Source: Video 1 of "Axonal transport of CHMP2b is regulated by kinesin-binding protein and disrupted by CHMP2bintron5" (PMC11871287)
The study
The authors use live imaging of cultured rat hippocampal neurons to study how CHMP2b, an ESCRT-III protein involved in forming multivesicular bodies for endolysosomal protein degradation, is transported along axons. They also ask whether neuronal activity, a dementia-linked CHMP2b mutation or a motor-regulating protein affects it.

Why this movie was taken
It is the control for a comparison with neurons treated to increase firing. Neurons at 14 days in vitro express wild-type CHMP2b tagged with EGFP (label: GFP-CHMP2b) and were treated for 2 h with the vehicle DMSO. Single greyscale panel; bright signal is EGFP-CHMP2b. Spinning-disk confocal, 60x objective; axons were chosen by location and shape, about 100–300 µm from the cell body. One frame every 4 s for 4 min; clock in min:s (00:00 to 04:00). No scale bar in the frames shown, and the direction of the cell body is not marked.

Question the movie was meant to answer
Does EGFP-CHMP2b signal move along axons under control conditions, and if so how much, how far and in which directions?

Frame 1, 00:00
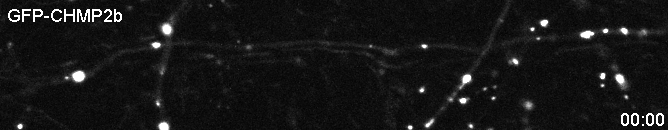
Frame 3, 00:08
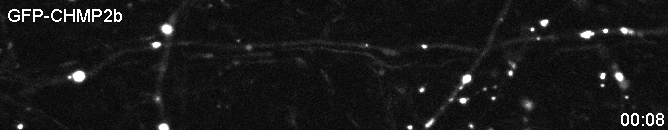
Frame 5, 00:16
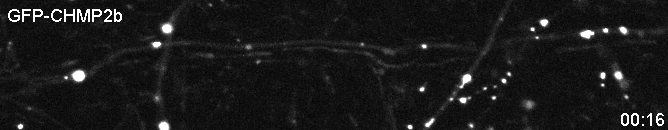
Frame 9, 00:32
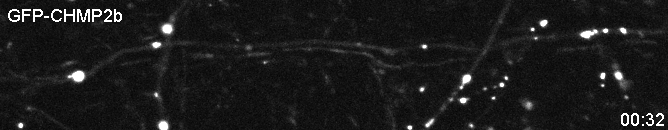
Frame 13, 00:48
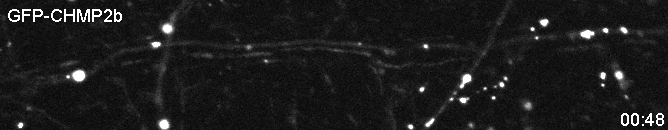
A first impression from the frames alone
One CHMP2b carrier apparently passes four parked structures, with a long stop at only one of them. Seen: a faint punctum passes two parked puncta quickly (00:20-00:32), reappears as a blurred spot beyond the large cluster (00:36-00:48), sits beside another punctum for about half a minute (to 01:56), then passes it (02:00-02:24). By 03:32 a blurred spot lies past the oblique axon and stays to the end. The parked puncta hardly move. Inference: parked organelles do not necessarily block the track, and stopping may depend on the particular partner or site (tether, contact, bouton). Established: axonal organelles can pass one another and pause at local sites. Identity through the overlaps and blurred stretches is not proven.

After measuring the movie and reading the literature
Moving CHMP2b spot slips past four parked spots
In one movie, one fluorescent CHMP2b-carrying spot travels along an axon past four parked spots, waiting about 24 seconds next to one of them, but it also stops about as long at two other places, so the wait does not show that parked spots control stopping.

What cannot be tested comes first: the movie has no synapse or organelle marker, so the cause of any stop is open, and identity by brightness could be checked at only one of four passes.

What is seen: in the control axon one CHMP2b-positive spot moves left for the whole movie and appears on both sides of four of four parked structures, as one line in the kymograph. At the fourth, both spots are resolved before and after; the one about twice as bright leaves and the dimmer stays. At the bright cluster the spot is hidden for about two frames, and its integrated signal is lower afterwards, so exchange there is possible. The grey baseline of the movie also rises, which makes that comparison unsafe in either direction. Loss of focus is the likely reason for the blur beyond the cluster, because the shaft is dim there, but the shaft is not clearly wider, and the spot is also blurred at x 470 where the shaft is not dim.

The reader's first inference, that parked organelles need not block the track, is supported by these passes and by one carrier in the stimulated movie that passes two of two parked spots. It covers two carriers in two movies, no more.

The second inference, that stopping depends on the partner or site, is not supported. The carrier rests 24 s beside the fourth spot, but also 24 s at x 568 and at least 28 s at x 471. The stretch at 568 lies 11-15 px from the edge of the cluster, so it could be counted as near it. Measured from edges, slow time is still no commoner near parked spots than with shifted positions (41% against 53% within 12 px, P=0.82). In the second movie all six slow steps are within 12 px of a parked spot, which is not unusual for that layout (P=0.47), and either test could miss a real effect.

During the wait the parked spot shifts about 3 px with the carrier, but the correlation vanishes when one more frame is included, the spot wandered almost as far alone, and the second movie shows no pull.

The paper plots this track in Fig 2A, labelled anterograde, and mentions intermittent pauses, without analysing passing in what I read. Overtaking, passing and pausing of axonal organelles are reported in PMC9718525, and pauses at stationary sites of the same protein in PMC4031619. PMC4695265, apparently the closest, could not be opened. This is an ordinary example of known stop-and-go transport.

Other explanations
1) Partner- or site-specific stopping (tether, contact, bouton). FOR: 52 s near the fourth parked spot against 12-16 s at the others; faint fixed swelling near x 550; V2 stop just short of 697. AGAINST: similar stops at 568 and 471; no enrichment in 2 of 2 tracks tested, both with low power. About 25%, untested without markers.
2) Crowding by parked organelles. FOR: review PMC6823667; slow stretch just after the cluster, 11-15 px from its edge. AGAINST: two of four passes show no slow stretch. About 15%, overlapping with rival 1.
3) Relay at the cluster. FOR: hidden for about 2 frames, saturated, emerging spot blurred, integrated signal lower at f13-20 than at f1-2. AGAINST: position and speed run on; saturated area 59 then 61 px, a weak test. About 15%.
4) Identity swap at the fourth punctum. AGAINST: brightness ratio kept. Below 5%.
5) Another axon or spot in the dim stretch at x 500-475. The line runs on, but the fit is faint there. About 10%.
6) Focus as the cause of the blur beyond the cluster. FOR: shaft dim there (8-10 against 20-37 grey levels). AGAINST: shaft width is not clearly larger (5-7 against 5-6 px), and at x 470 the spot is blurred (sigma 2.2-2.9) where the shaft is not dim (17 grey levels, 4 px wide). Likely but not shown.
7) Whole-field drift: excluded by the reference spots.

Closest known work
Nearest opened: PMC9718525 (passages read). Same: NPY-tagged organelles in an axon overtook, passed, reversed and paused, and paused at synapses more than chance; LAMP1 and RAB7 organelles passed NPY ones. Differs: in vivo mouse, no CHMP2b. PMC4031619 (passages read): BACE1-YFP carriers often paused at stationary BACE1 sites, mostly presynaptic, in slices and cultured hippocampal neurons; differs in the protein. PMC4695265, not opened (not in the open collection), title only from a reference list: 'Cargos slow down when crossing stationary organelles', probably the most direct precedent. PMC6823667 (review, passages read): stationary cargo can impede movers; motors can bypass. PMC10645962 (passages read): jams and detours in cells. PMC7873188 (abstract only): pauses at microtubule ends. What is left as new: only that CHMP2b carriers do it, in 2 carriers in 2 movies.

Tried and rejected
Drift and repeated frames: rejected. Display scaling: the baseline does rise, so whole-movie brightness was not used as proof of identity. Enrichment of slow time near parked spots, by centre and by edge: not found in V1 or V2; low power. The track method does detect stops by eye-visible criteria (546 at f24-30). Coupling of the parked punctum: r=0.86 over f24-30 but -0.02 over f23-30; the punctum moved about 2.5 px by itself in f1-9; no pull on 697 in V2. Relay by cluster area: no change, weak. Not run: marker colocalisation or photoactivation, impossible here. Pixel size not given, so distances stay in pixels.

